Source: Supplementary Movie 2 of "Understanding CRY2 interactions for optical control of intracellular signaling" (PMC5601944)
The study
CRY2 is a blue-light receptor from the plant Arabidopsis, used as an optogenetic tool. Under blue light it can bind a partner protein, CIB1, and can also bind other CRY2 molecules. The authors alter charged residues near the two ends of CRY2 (its light-sensing part, residues 1-498) and test what this does to each interaction.

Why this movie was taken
It compares CRY2 versions in living COS7 cells, without added CIB1. Each panel shows a cell expressing one version tagged with mCherry (greyscale; brightness reports where the CRY2 is). Top row: wild type (wt); Δ2-6 (residues 2-6 deleted); neutral2-6 (charged residues there replaced by neutral ones); Δ491-498; E490G (glutamate 490 changed to glycine). Bottom row: Δ490-498, Δ489-498, Δ488-498 and Δ487-498, progressively longer C-terminal deletions. Epifluorescence, 100x objective. Blue light pulses of 200 ms were given every 5 s for 500 s; the clock is at top left. No scale bar is visible.

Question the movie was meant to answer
Does the distribution of each CRY2 version within the cell change during blue light stimulation, and if so how, when, and in which panels?

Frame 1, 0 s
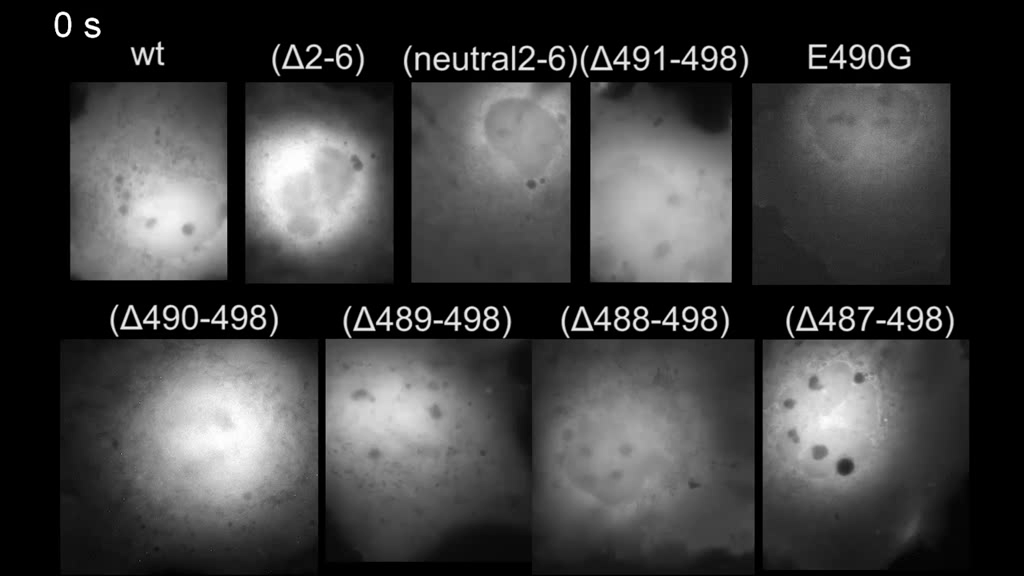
Each COS7 cell carries one mCherry-tagged version of the CRY2 photosensory region, and before stimulation takes hold every version is still largely dispersed, with no obvious bright clusters. CRY2 holds a flavin (FAD); from other work, blue light changes the flavin's redox state, and the activated protein can bind CIB1 or other CRY2 molecules. Activation decays over minutes in the dark, so pulses every 5 s should keep much of the pool active. With no CIB1 added, clustering would mainly report CRY2 self-association, and the panels ask how charge near each end tunes it. E490G is already known as the strongly clustering "CRY2olig" mutation.

The mCherry signal is smooth through cytoplasm and nucleus, as expected for freely diffusing protein. In Δ2-6 and neutral2-6 the nucleus is dimmer than the cytoplasm around it, whereas in wt and several others the nuclear region is as bright or brighter, partly because epifluorescence sums light through the thick cell centre. Dark spots exclude CRY2: those within nuclei are probably nucleoli, others vesicles or vacuoles. Δ487-498 shows faint threadlike texture around the nucleus, perhaps cytoplasm between organelles. E490G is dim, suggesting lower expression, which matters because self-association depends on concentration.

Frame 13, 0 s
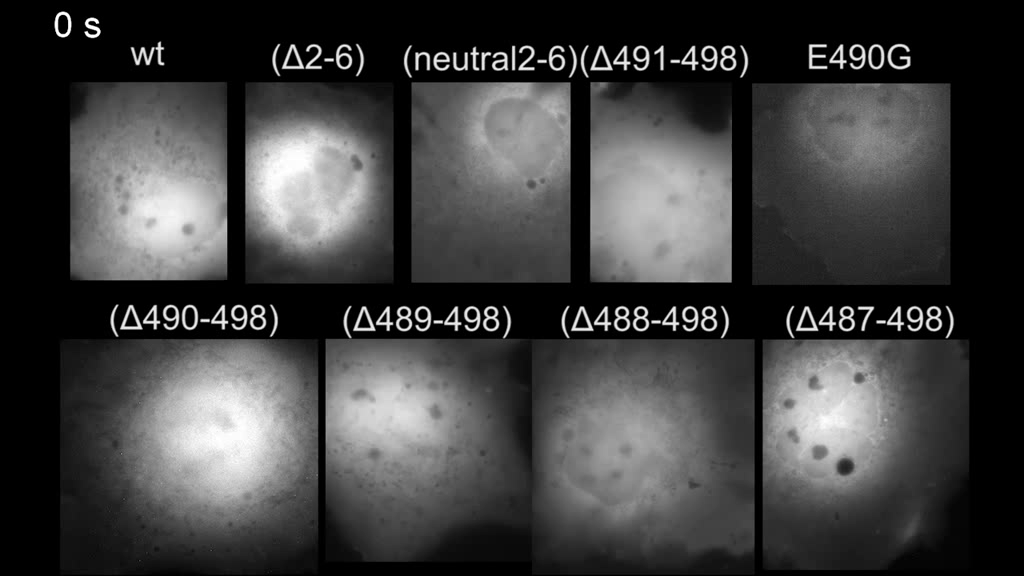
None of the CRY2 versions has redistributed: the clock still reads 0 s, so this is the same starting state rather than a response, or a failure to respond, to light. In every cell the mCherry-tagged protein remains diffuse around the same nucleoli and excluded organelles, and the slight change in graininess, clearest in Δ490-498 and the dim E490G cell, is image noise rather than small clusters forming.

This baseline is still informative. E490G and the C-terminal deletions show no widespread aggregates, so these changes do not by themselves drive CRY2 into large assemblies at the start. Δ487-498 is the one cell with marked structure already: a small bright dot beside the nucleus, a faint bright line along the nuclear edge, and a short bright band near the cell margin, probably a membrane fold with thicker cytoplasm. Dimers or small oligomers could be present anywhere, because they would be too small to resolve and would still look diffuse. If bright puncta appear once the pulses accumulate, they can be read as light-driven self-association rather than pre-existing aggregation.

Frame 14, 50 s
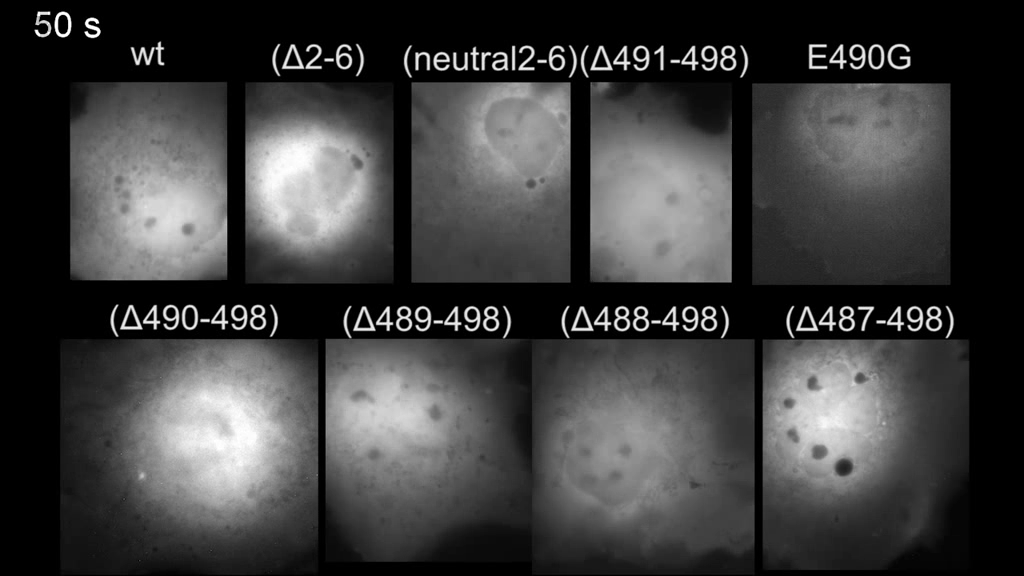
After about ten light pulses, nearly all the CRY2 in every cell is still dispersed, and wt, Δ2-6, neutral2-6 and Δ491-498 show no convincing puncta. From other work, CRY2 is photoactivated within seconds, so activation itself is probably not what is lacking. Activated molecules may still be pairing into oligomers too small to resolve, since a visible cluster requires many molecules to collide and stay bound.

The one conspicuous change is in Δ490-498, where a single bright spot has appeared in the peripheral cytoplasm. It could be a first cluster, but one spot could also be a vesicle moving into focus. E490G remains diffuse despite its reputation, apart from one or two faint specks near the nucleus at the edge of the view, perhaps because its low expression slows nucleation; its nucleoli look crisper, which a small focus change would explain. The dot beside the nucleus in Δ487-498 is as it was at 0 s, so it is not a light response.

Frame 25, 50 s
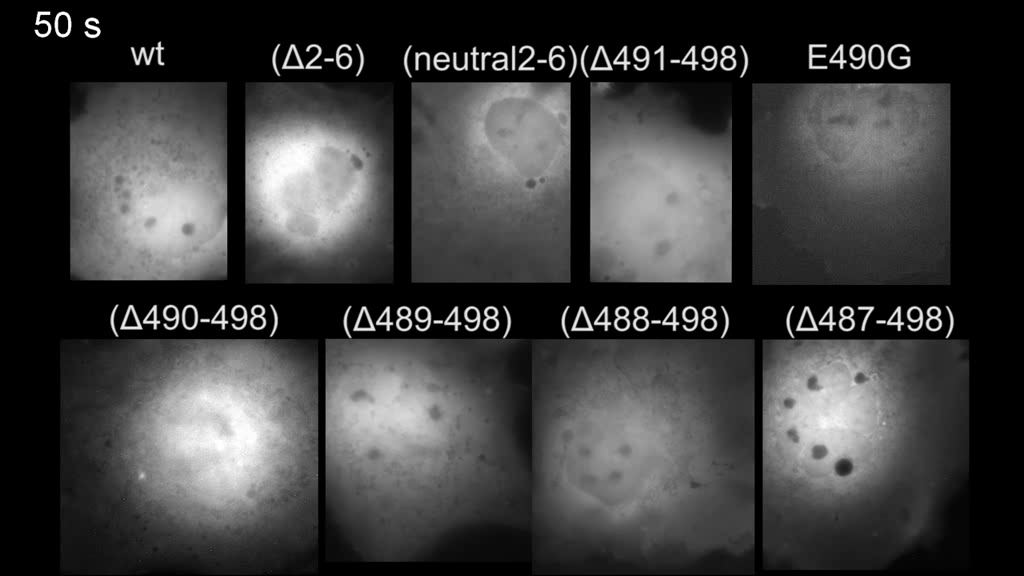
None of the CRY2 versions has redistributed, because the clock still reads 50 s and this is the same time point held, not further time under blue light. The mCherry-tagged protein stays dispersed in every cell, around the same nucleoli and excluded organelles, and the faint changes in graininess are compression noise rather than small oligomers growing.

The lone bright spot in the peripheral cytoplasm of Δ490-498 is still there, but without elapsed time this says nothing about its stability. A real CRY2 cluster should grow or be joined by others as pulses continue, whereas a vesicle would probably move or drift out of focus. The lack of visible clusters, even in E490G, therefore sets no limit on self-association beyond what ten pulses had already shown.

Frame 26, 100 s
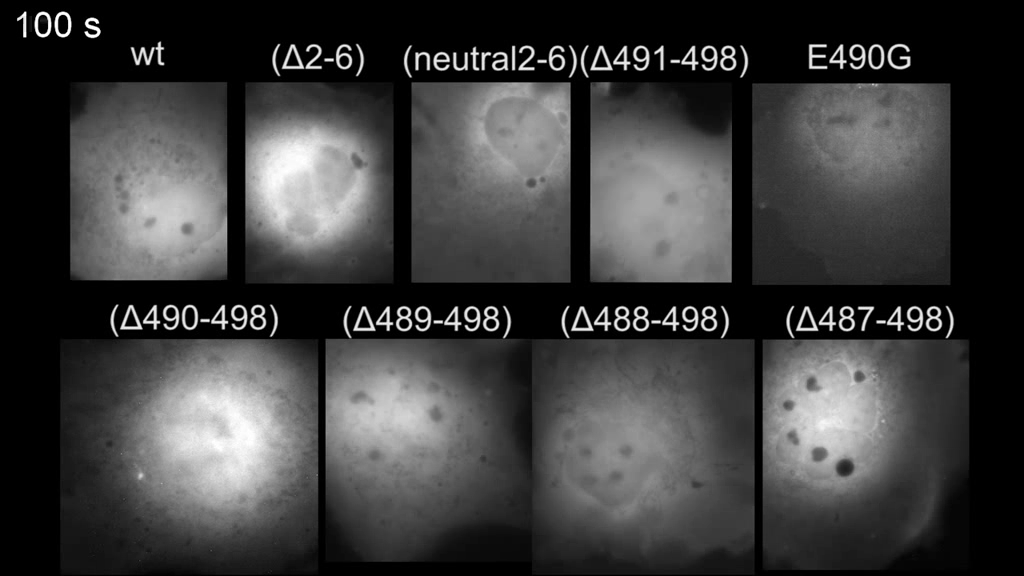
After about twenty pulses, most CRY2 is still dispersed, so large-scale clustering has not begun in any version. In wt and Δ2-6, the excluded vesicles shift and change shape while the surrounding mCherry stays smooth, which is ordinary organelle traffic and focus drift rather than CRY2 redistribution.

E490G gives the best hint of a response: a few tiny specks beside the nucleus have become clearly brighter than at 50 s. These could be small oligomers just becoming resolvable, fitting this mutant's known strong self-association, but most of the cell is still only finely grained and near the noise. A bright point at a corner of the cell margin is not part of this, since the margin was already bright there at 0 s.

The Δ490-498 spot persists in place without obvious growth or companions, so it need not be a light-driven cluster. In Δ487-498, the line along the nuclear edge has sharpened and the band near the cell margin has lengthened into a curve; both were present at the start and probably reflect the nuclear edge coming into focus and a moving membrane fold, not CRY2 recruitment.

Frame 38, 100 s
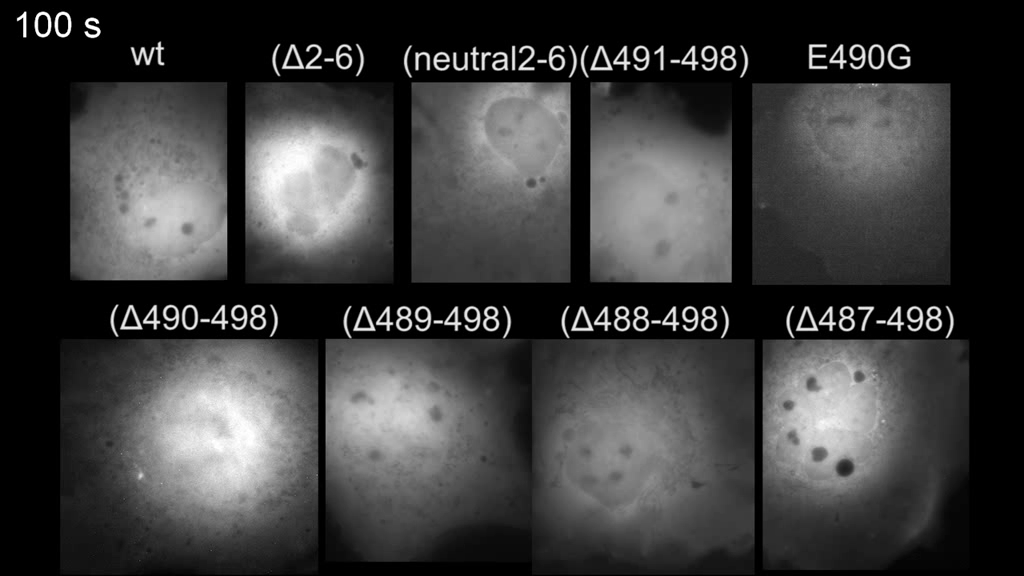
None of the CRY2 versions has redistributed, because the clock still reads 100 s and this is the same time point held. The mCherry-tagged protein remains mostly dispersed around unchanged nucleoli and organelles, and the sharper grain in E490G and Δ490-498 is compression noise, not oligomers growing. The grainy cytoplasm of E490G therefore gains no support as a clustering response, and the lone Δ490-498 spot has had no time to grow or move.

Beside the nuclear edge in Δ487-498 are several tiny bright specks in the cytoplasm. They could be small CRY2 assemblies, although similar specks and the dot were already there at 0 s, so bright structures in this place need not depend on light. If light is driving self-association in this version, such specks should multiply or brighten with further pulses; vesicles or trapped protein should not.

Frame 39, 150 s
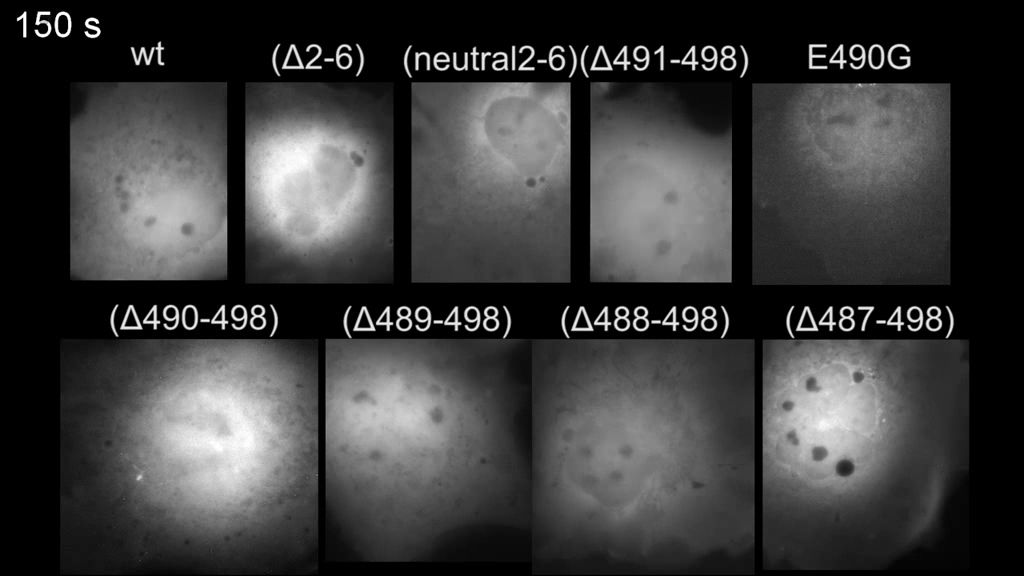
After about thirty pulses, the CRY2 pool in every cell is still overwhelmingly dispersed, and no version has begun wholesale clustering. In wt and Δ2-6 the mCherry signal stays smooth while small excluded organelles shift, so any oligomers there remain below resolution.

E490G CRY2 may be starting to self-associate. The specks beside its nucleus are brighter again, and small bright points across the cell are roughly twice as many as at 50 or 100 s, although each is barely above the grain. The bright point at its cell margin is unchanged, as expected for a feature of the cell edge rather than a cluster.

In Δ487-498, the tiny specks along the nuclear edge persist and look slightly crisper, without a clear increase in number. Its curved band near the cell margin has become more distinct and has shifted outward, probably a moving membrane fold with thicker cytoplasm. The Δ490-498 spot also persists, with little sign of the growth expected of a cluster recruiting CRY2.

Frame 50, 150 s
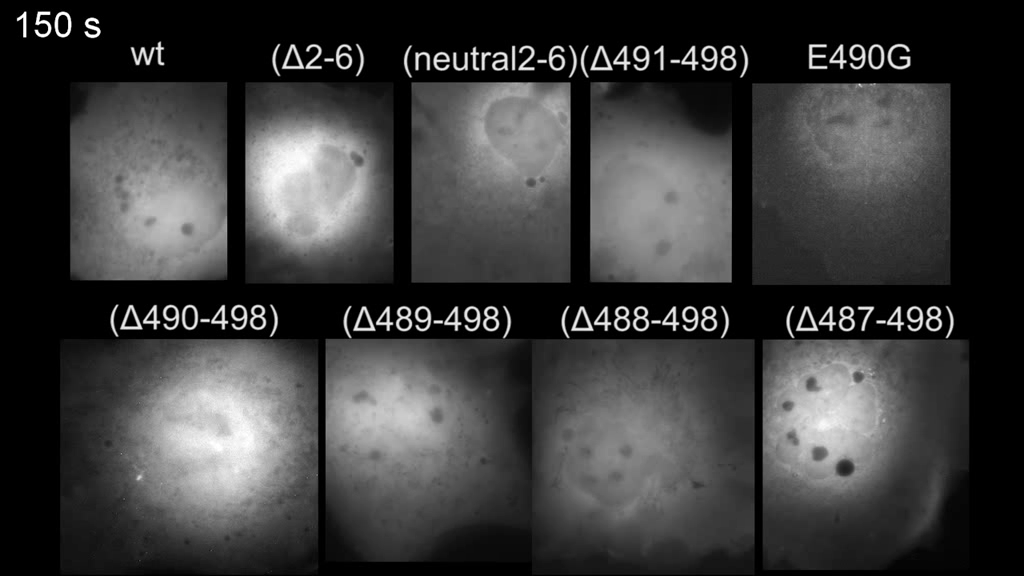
None of the CRY2 versions has redistributed: the clock still reads 150 s, so the cells have had no further pulses or time in which activated molecules could collide and assemble. The mCherry-tagged protein stays dispersed around the same nucleoli and excluded organelles. The sharper grain in E490G and Δ490-498 is compression noise, so it adds nothing to the case for growing oligomers, and the specks beside the Δ487-498 nucleus are the same ones as before.

One feature not noted earlier is in Δ488-498, where faint, brighter streaks lie in the cytoplasm along one side of the nucleus. Their drawn-out shape suggests cytoplasm squeezed between organelles or a fold at the nuclear edge more than round CRY2 clusters, but this is a guess. If they were assembling CRY2, they should resolve into compact puncta and draw down the diffuse signal as pulses continue.

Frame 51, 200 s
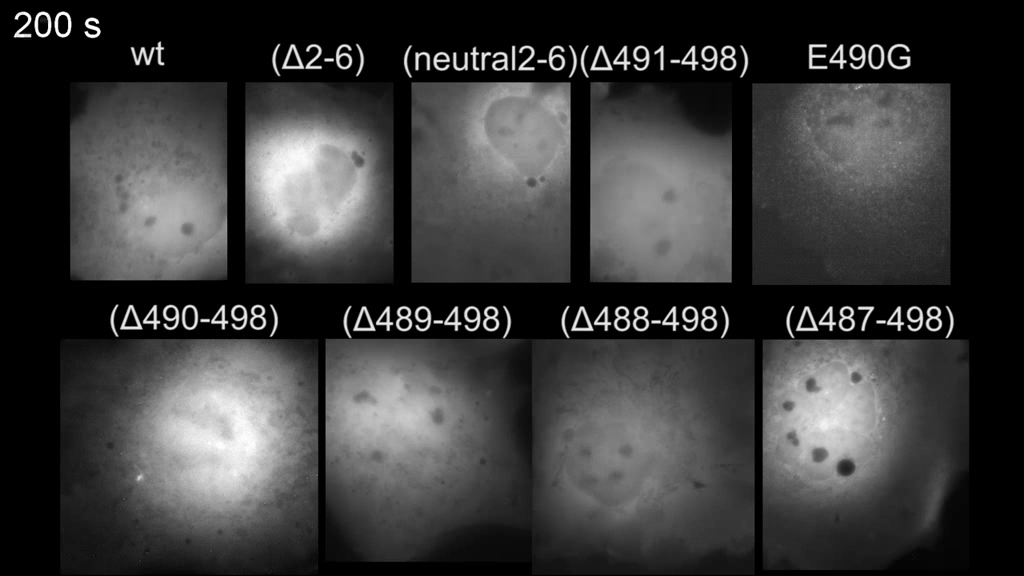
E490G CRY2 is now visibly self-associating. After about forty pulses its cytoplasm around the nucleus is finely speckled, with tiny bright points extending outward from the nuclear edge, more than twice as many as at 150 s. This fits many small assemblies forming at once, each holding few molecules, as might be expected for a strongly oligomerizing mutant at low concentration. The nucleoli are no sharper than before, so a focus change is an unlikely cause, but most points are still faint.

In wt, Δ2-6, neutral2-6, Δ491-498 and Δ489-498, the CRY2 stays smoothly dispersed, so any oligomers remain unresolved. The Δ488-498 streaks have not condensed into puncta, which favours cytoplasmic texture over CRY2 assembly, and the Δ487-498 specks have not multiplied as its nuclear edge changes focus.

The Δ490-498 spot is still the only distinct one in that cell. It has neither grown nor gained clear companions, since the sharpest tiny points nearby have been fixed in place since 0 s and are probably camera pixels, so it shows no ongoing recruitment.

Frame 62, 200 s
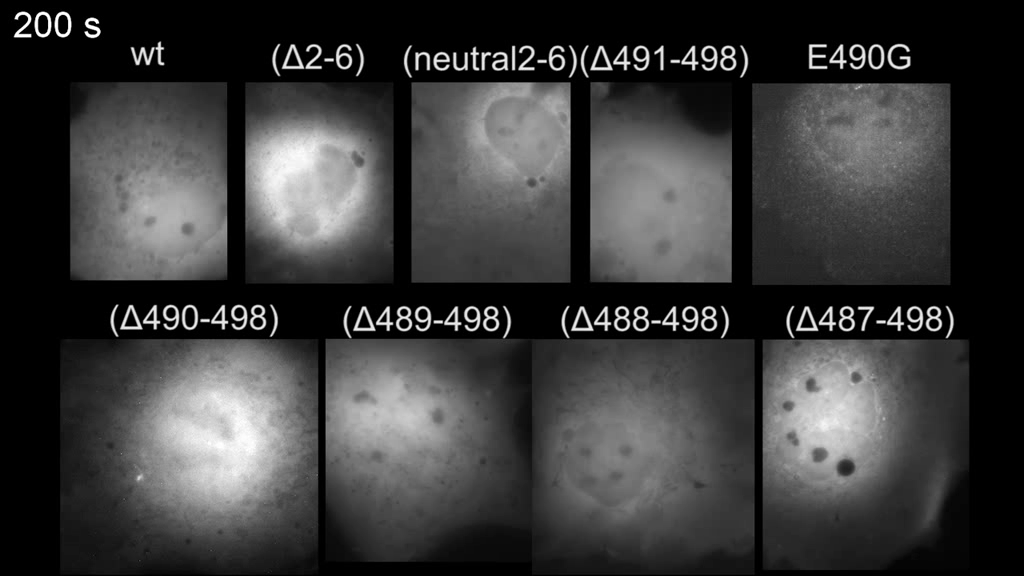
None of the CRY2 versions has redistributed: the clock still reads 200 s, so this is the same time point held, with no further activation or time for assembly. The mCherry-tagged protein stays dispersed around the same nucleoli and excluded vesicles, including in Δ2-6 and neutral2-6, where the small differences in texture are compression noise.

In E490G the bright points around the nucleus keep their places while the finer grain varies, so the points are probably real structure in the cell. Persistence within a held image cannot show that the points are stable or light-driven, but their increase over the 50 s before this hold, while wt stayed smooth under the same pulses, favours a response to light. If they are CRY2 oligomers, further pulses should make them brighter or fewer and larger as they recruit protein or merge, and the diffuse signal between them should fall.

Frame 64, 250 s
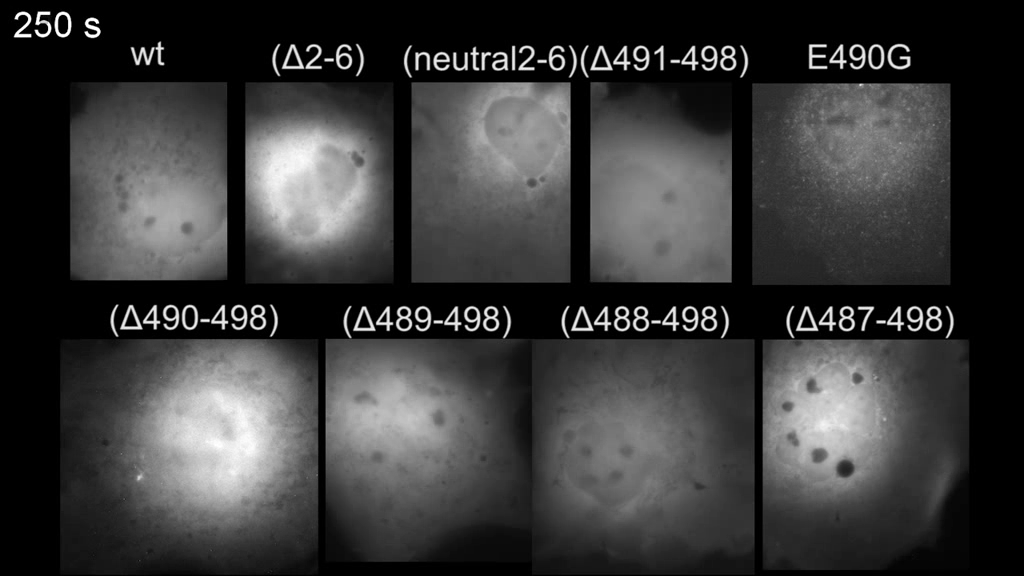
E490G CRY2 now forms clearly resolved clusters: after about fifty pulses, many discrete bright puncta stand out in the cytoplasm around the nucleus and, more sparsely, toward the cell periphery. The nucleoli are about as sharp as before, so focus alone is an unlikely cause, and this meets the earlier prediction of brighter assemblies with further pulses. The puncta are numerous and small, suggesting nucleation at many sites with limited growth, probably because this dim cell has little CRY2 to recruit. The signal between puncta has begun to fall, by roughly 5-10% near the nucleus since 50 s, while the total signal there is unchanged, as expected if molecules are moving from the diffuse pool into clusters.

The other versions remain overwhelmingly dispersed. In wt and Δ2-6, only excluded organelles have shifted slightly. The Δ490-498 spot is still in place with little growth, and the Δ487-498 nuclear edge has softened while a few specks remain beside it, so neither cell yet shows convincing light-driven assembly. Visible clustering thus depends on the version, although unequal expression still limits direct comparison.

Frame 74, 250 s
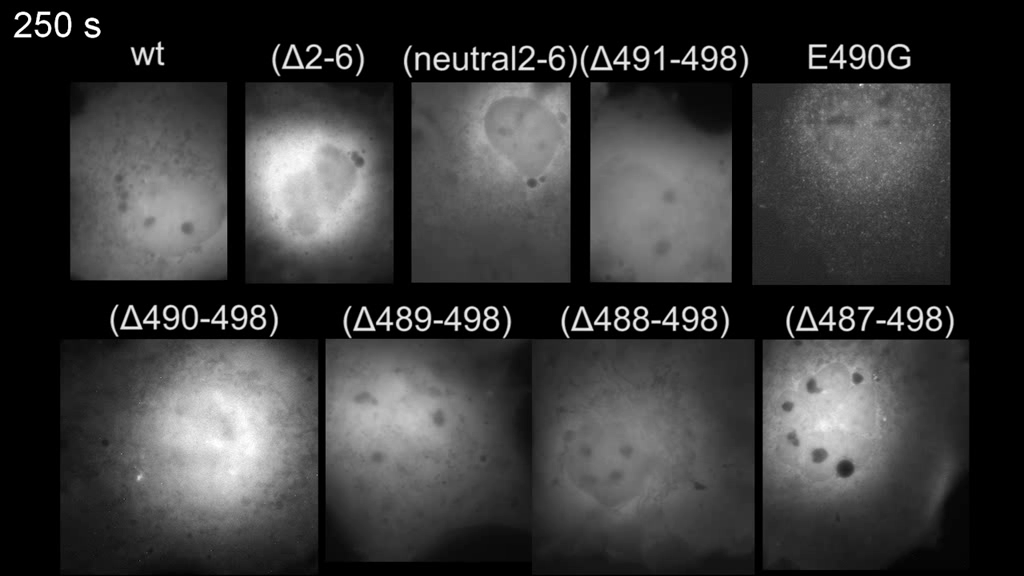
None of the CRY2 versions has redistributed further: the clock still reads 250 s, so the cells have had no more light or time for clusters to grow. The brightest E490G puncta keep their places around the nucleus and toward the periphery while the finer grain between them varies. The larger puncta are therefore probably real CRY2 assemblies, but the faintest peripheral points are not all trustworthy, and any count of clusters there would be too high.

The contrast with the smooth mCherry signal in wt, neutral2-6 and Δ491-498 stands, though it shows only that those versions have formed no assemblies large enough to resolve. If the E490G puncta are still recruiting activated CRY2, later pulses should brighten or merge them. If the free pool is nearly spent, they should change little.

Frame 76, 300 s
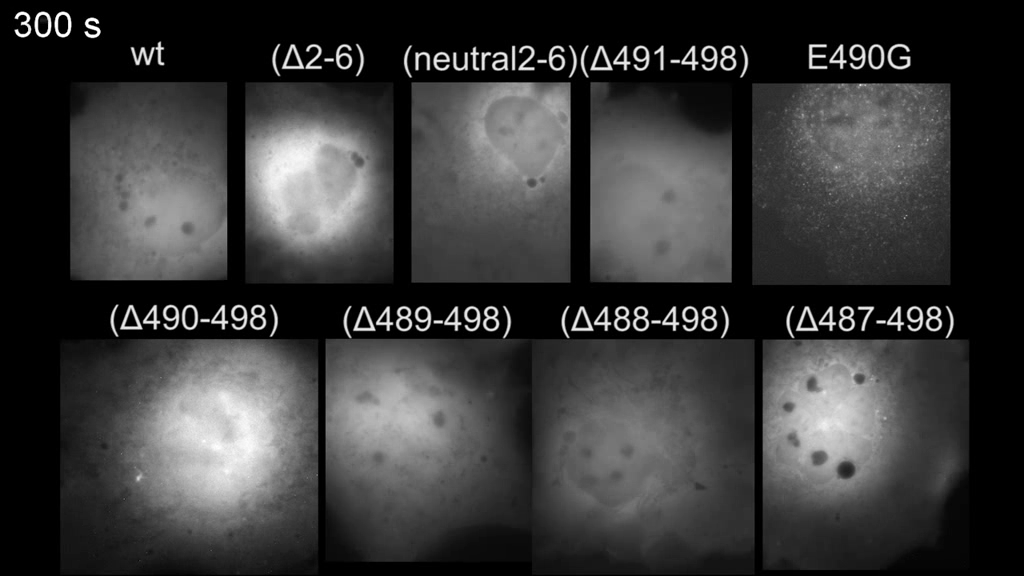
E490G CRY2 keeps assembling: after about sixty pulses its puncta are brighter and more distinct, both around the nucleus and in the peripheral cytoplasm, where single bright points now stand clear of the fine grain. This supports continued recruitment of activated CRY2 over an exhausted free pool. Growth by capturing diffusing molecules and merging of small clusters are both plausible, but 50 s steps cannot separate them. The nucleoli remain visibly excluded, and the puncta are still small, as expected if many sites share little protein.

Δ487-498 shows several crisp specks in the cytoplasm along one side of the nucleus, no more numerous than at the start. They stand out as the nuclear edge itself goes out of focus, so slow, sparse self-association is not needed to explain them. Its band near the margin has shortened, dimmed and moved right out to the cell edge, favouring a travelling membrane fold over stable CRY2 accumulation. The Δ490-498 spot persists without clear growth, and CRY2 in the remaining versions is still dispersed.

